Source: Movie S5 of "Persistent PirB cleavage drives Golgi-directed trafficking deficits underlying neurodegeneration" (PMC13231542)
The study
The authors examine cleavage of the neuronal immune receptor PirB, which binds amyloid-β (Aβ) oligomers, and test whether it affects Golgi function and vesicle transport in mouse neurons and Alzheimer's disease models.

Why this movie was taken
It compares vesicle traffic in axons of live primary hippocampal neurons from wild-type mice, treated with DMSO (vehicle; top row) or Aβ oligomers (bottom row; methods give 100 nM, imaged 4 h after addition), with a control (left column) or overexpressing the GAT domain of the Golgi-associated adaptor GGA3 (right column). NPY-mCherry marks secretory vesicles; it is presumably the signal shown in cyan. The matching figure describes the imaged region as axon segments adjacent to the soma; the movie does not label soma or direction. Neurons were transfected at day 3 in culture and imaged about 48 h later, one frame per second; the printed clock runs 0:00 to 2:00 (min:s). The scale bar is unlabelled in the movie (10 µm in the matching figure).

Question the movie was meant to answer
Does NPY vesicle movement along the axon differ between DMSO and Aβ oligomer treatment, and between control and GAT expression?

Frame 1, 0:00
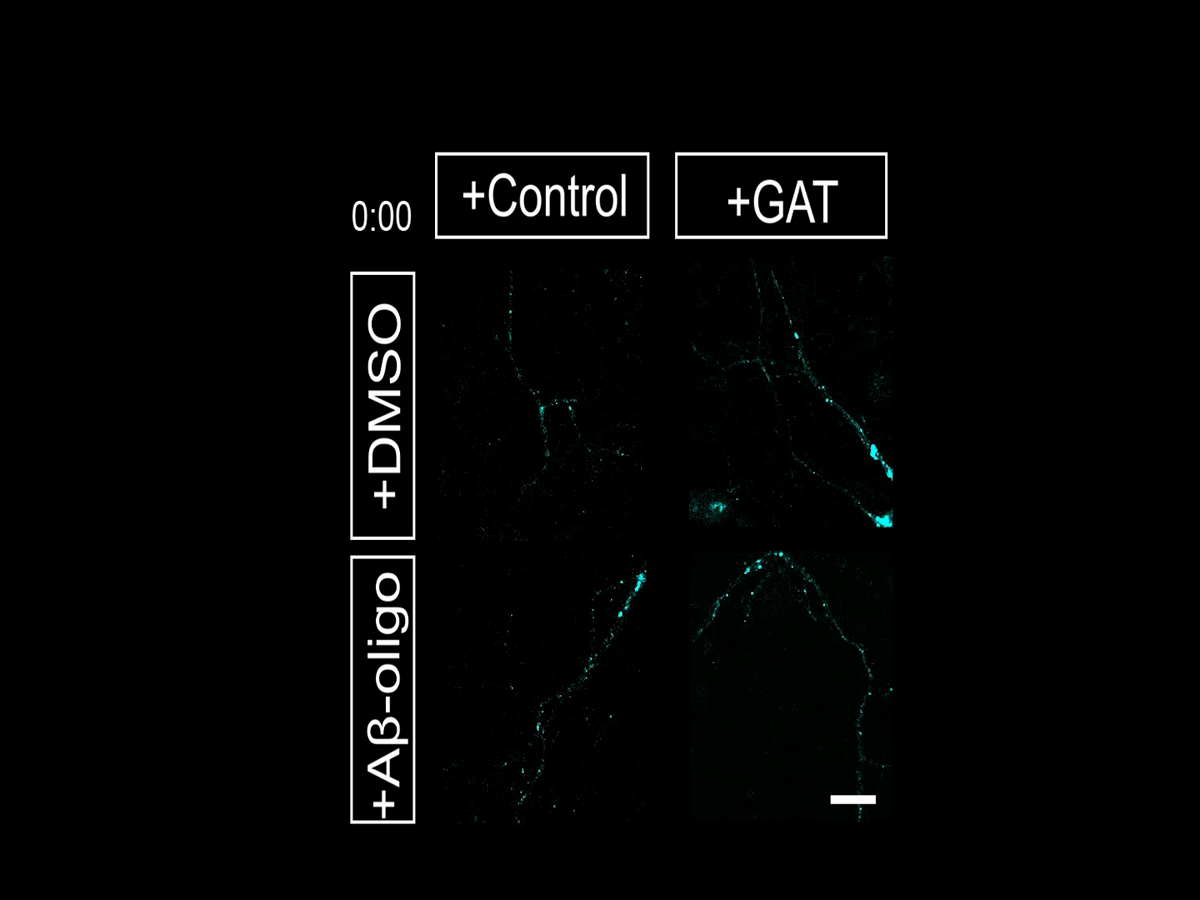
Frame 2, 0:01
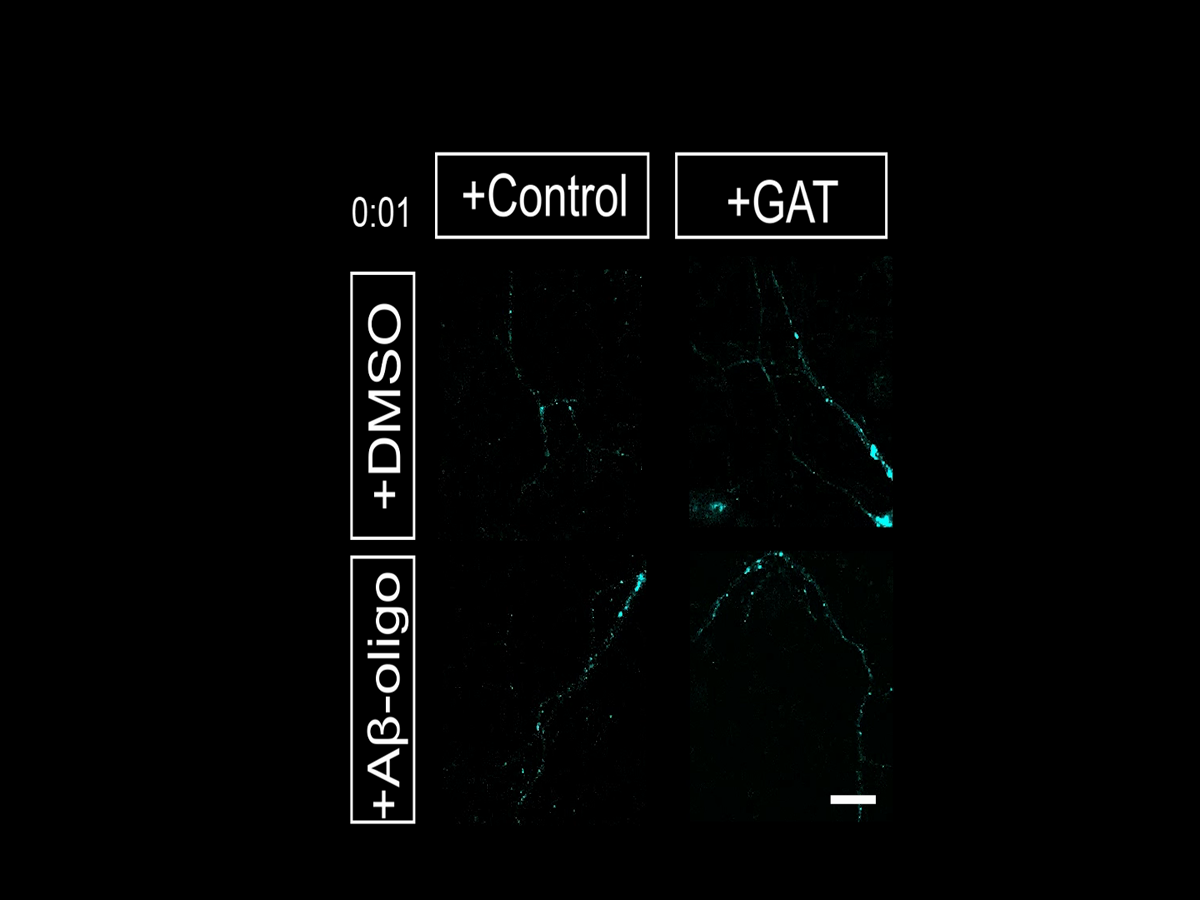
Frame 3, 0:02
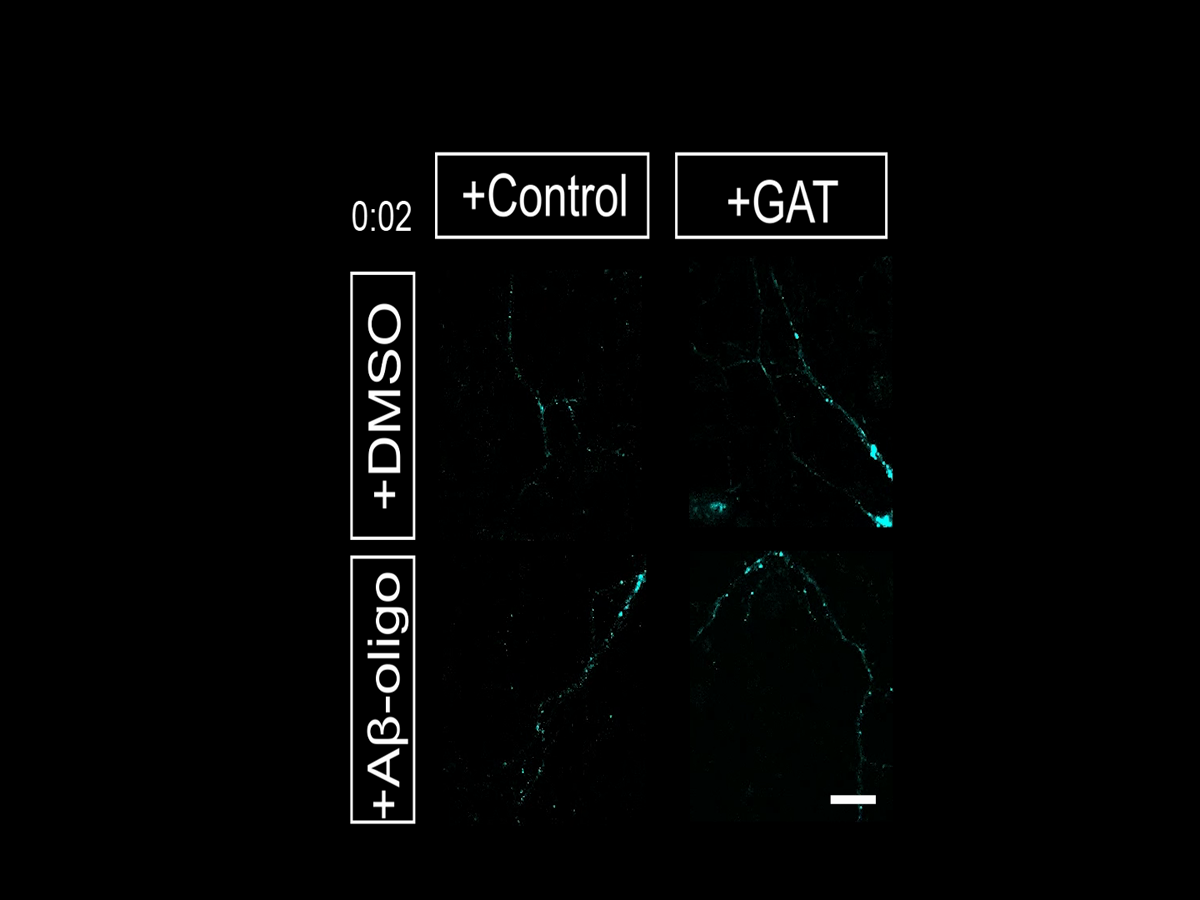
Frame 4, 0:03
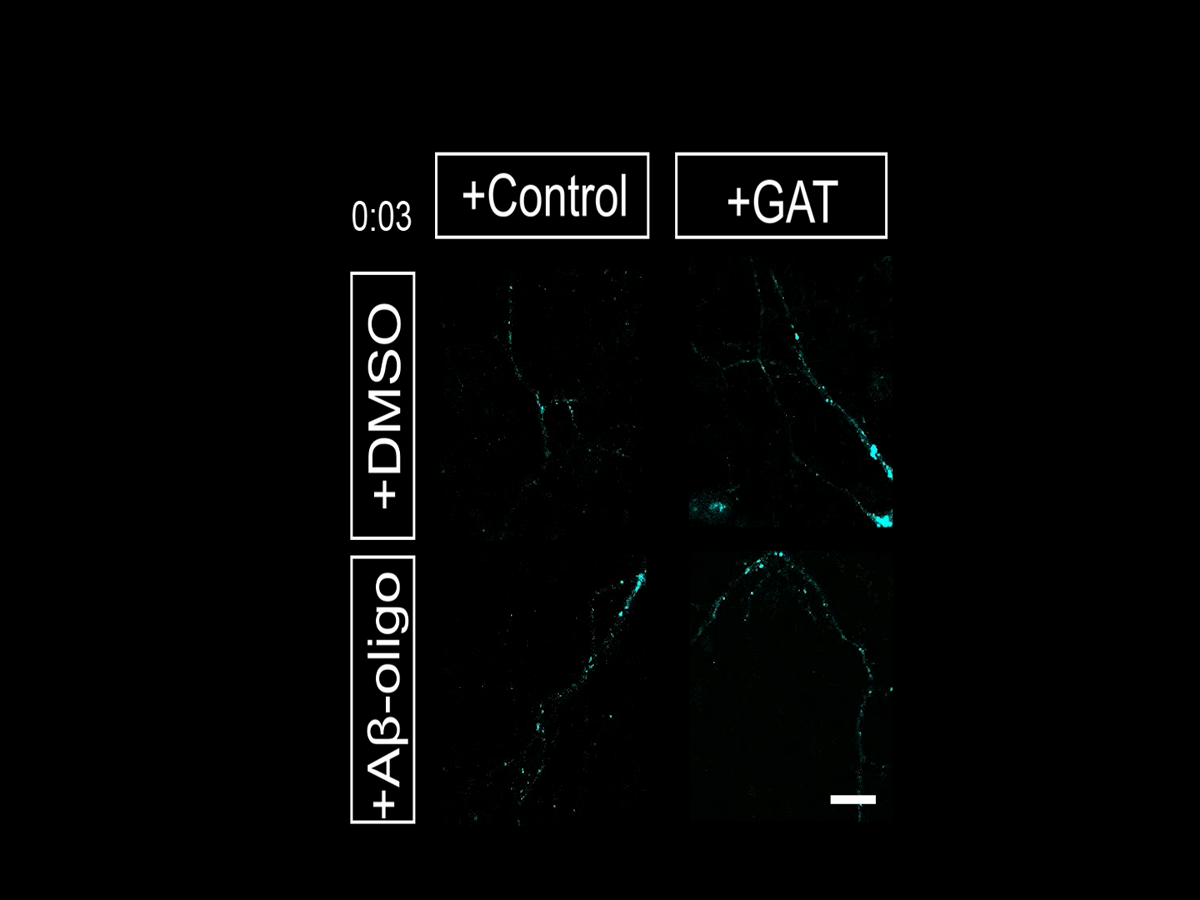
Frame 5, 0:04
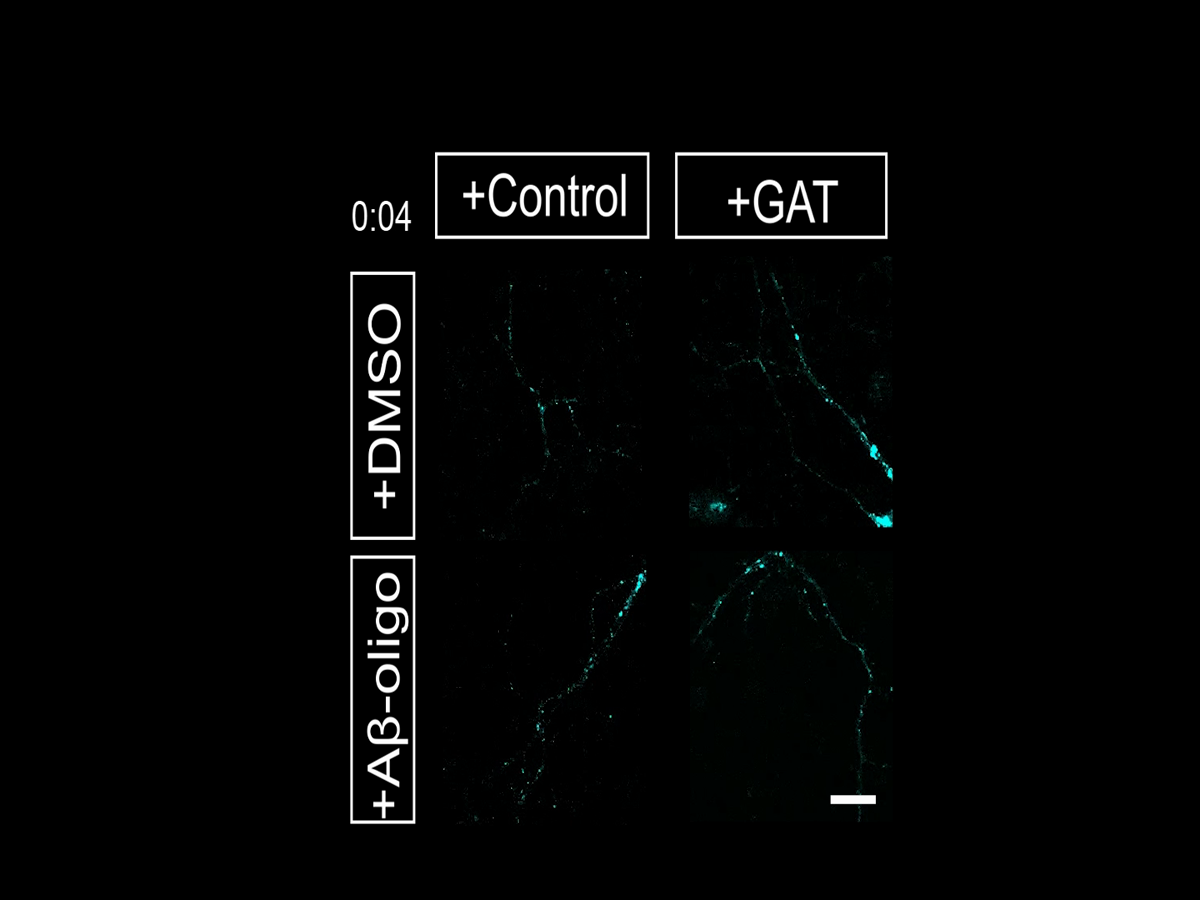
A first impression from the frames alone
Every resolved NPY vesicle is immobile for two minutes, including isolated ones. In the frames, clusters and lone puncta keep their sites, with shifts of at most about 0.4 µm per the notes (10 µm bar assumed), while the other three fields show vesicles running several µm or more. Other work described in the notes includes slowing without arrest after acute Aβ, so complete stillness is a strong form of the effect. Lone puncta that neither run nor oscillate argue against a local jam. They fit a shared cause: motors not engaging, tethering, lost microtubules, energy failure or a dying axon. This is one axon, so the cause is open.

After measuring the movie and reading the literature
Amyloid-treated nerve fibre: vesicle traffic nearly stops
In the one amyloid-treated neuron shown without the rescue protein, no normally bright vesicle makes a run in two minutes, though a few creep a micrometre or two; the paper already prints this near-still trace, and its plot shows that most treated neurons still move some vesicles.

Secretory vesicles in a young hippocampal axon normally include a moving minority that runs several micrometres either way. Three of the four neurons in this movie show that. The single Aβ-oligomer neuron without GAT does not. The decisive tests of cause (before/after imaging, viability, microtubules, replicate Aβ movies) are not available, so only the arrest itself can be judged.

The strict claim, every vesicle immobile within 0.4 µm, fails. On a thin branch leaving the bright end, one punctum jogs about 1 µm early and a dim one creeps up to 2 µm around frames 75-105; a slow-motion detector confirms the creep (15.6 versus 7.8 shuffled) and is weakly above its shuffled level on the main shaft and side process. A cluster near the bright end shifts 0.9 µm.

The narrower claim, no visible runs, holds for this one neuron. Kymographs of all four traced processes are essentially vertical. Scores for fast runs sit at time-shuffled level, while other fields score 16-22 against 10-14. Artificial runners as bright as typical real ones were found 10 of 10 times on shaft and thin branch; dim fast ones were mostly missed there. None of 51 tracks ranged beyond 2 µm, against 8 of 50, 18 of 84 and 14 of 58 in the sister fields and 7-35% in eight fields without Aβ. Frame repeats, drift and bleaching do not explain it. Lone puncta away from the thin branch are nearly as still as off-axon specks, which argues against a local jam but does not separate motor failure, tethering, microtubule loss or a failing cell.

The source paper already contains this. Fig 6a prints the almost all-vertical kymograph of this cell, small creeps included. Fig 6b puts it in context: about 4 of 10 Aβ neurons at zero anterograde and 3 of 10 at zero retrograde, so at most 3 of 10 could be stopped both ways, and three keep retrograde fractions within the DMSO range. The shown cell is therefore from the severe end, not typical. The text reports strong inhibition both ways and attributes it, by citation, to cytotoxicity including microtubule depolymerisation.

Partial Aβ-induced loss of KIF1A or BDNF-vesicle transport is established; one group reports it without microtubule loss or acute death, which sits uneasily with the paper's stated cause. PirB-CTF alone lowers only anterograde traffic, so PirB cleavage may not explain the whole block (inference).

Conclusion: a real near-arrest in one neuron, already printed and plotted; cause open, sick cell not excluded.

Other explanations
1) Sick or dying cell, from Aβ toxicity or by chance (about 22%). For: all processes are quiet; the GFP image shows a spiky soma with a dark hole. Against: GFP-filled processes are smooth and unbeaded, and a few other Aβ neurons also plot at zero. No viability test; not excluded. 2) Thick process is a different neurite with naturally little traffic (about 5%). Fig 6a boxes the looping thin branch beside it, and the printed kymograph shares the early jog, drifting bright line and late oblique trace of my thin-branch kymograph, so it was probably drawn there (visual match). But the thin branch also lacks runs. 3) Missed dim vesicles or display artefact (about 3% for the whole effect): normal-brightness runners are excluded, dim ones on shaft and thin branch are not; frame repeats and bleaching are shared by other fields. 4) Local jam: unlikely, since lone puncta on separate processes are still.

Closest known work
Nearest: PMC13231542 (source, opened): same cell, same result, so nothing of the main finding is left as new. Outside it: PMC7768277 (opened): 500 nM Aβ oligomers for 18 h cut axonal KIF1A-GFP anterograde flux 7.03 to 2.71 per min, retrograde unchanged; GSK3β-dependent, tau-independent; it summarises Decker 2010 and Ramser 2013 as BDNF-vesicle impairment independent of tau, microtubule loss and acute death. Same: hippocampal axons, Aβ oligomers, dense-core-vesicle system. Differs: motor label, dose, time, partial, anterograde only. PMC4546183 (opened): intracellular Aβ oligomers lower axonal BDNF flux both ways. PMC3425572 (opened): 2 µM Aβ for 24 h lowers mitochondrial motility both ways. PMC8209480 (opened): 4 h Aβ25-35 lowers anterograde Golgi-vesicle traffic in dendrites. PMC3744947 (Ramser 2013): not openable.

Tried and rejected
Frozen or duplicated frames: present in all fields. Drift and bleaching: too small. Hidden dim runners: median-subtracted kymographs and implants exclude normal-brightness ones only. Fast line detector as proof of total stillness: rejected, blind below 1 px/frame; the slow detector then found creep. Two-dimensional tracker as sole evidence: rejected, misses fast implants. Neurite misidentification: the thin branch also lacks runs. Could not be run: replicate Aβ movies, fixed-cell jitter, viability, microtubule imaging.

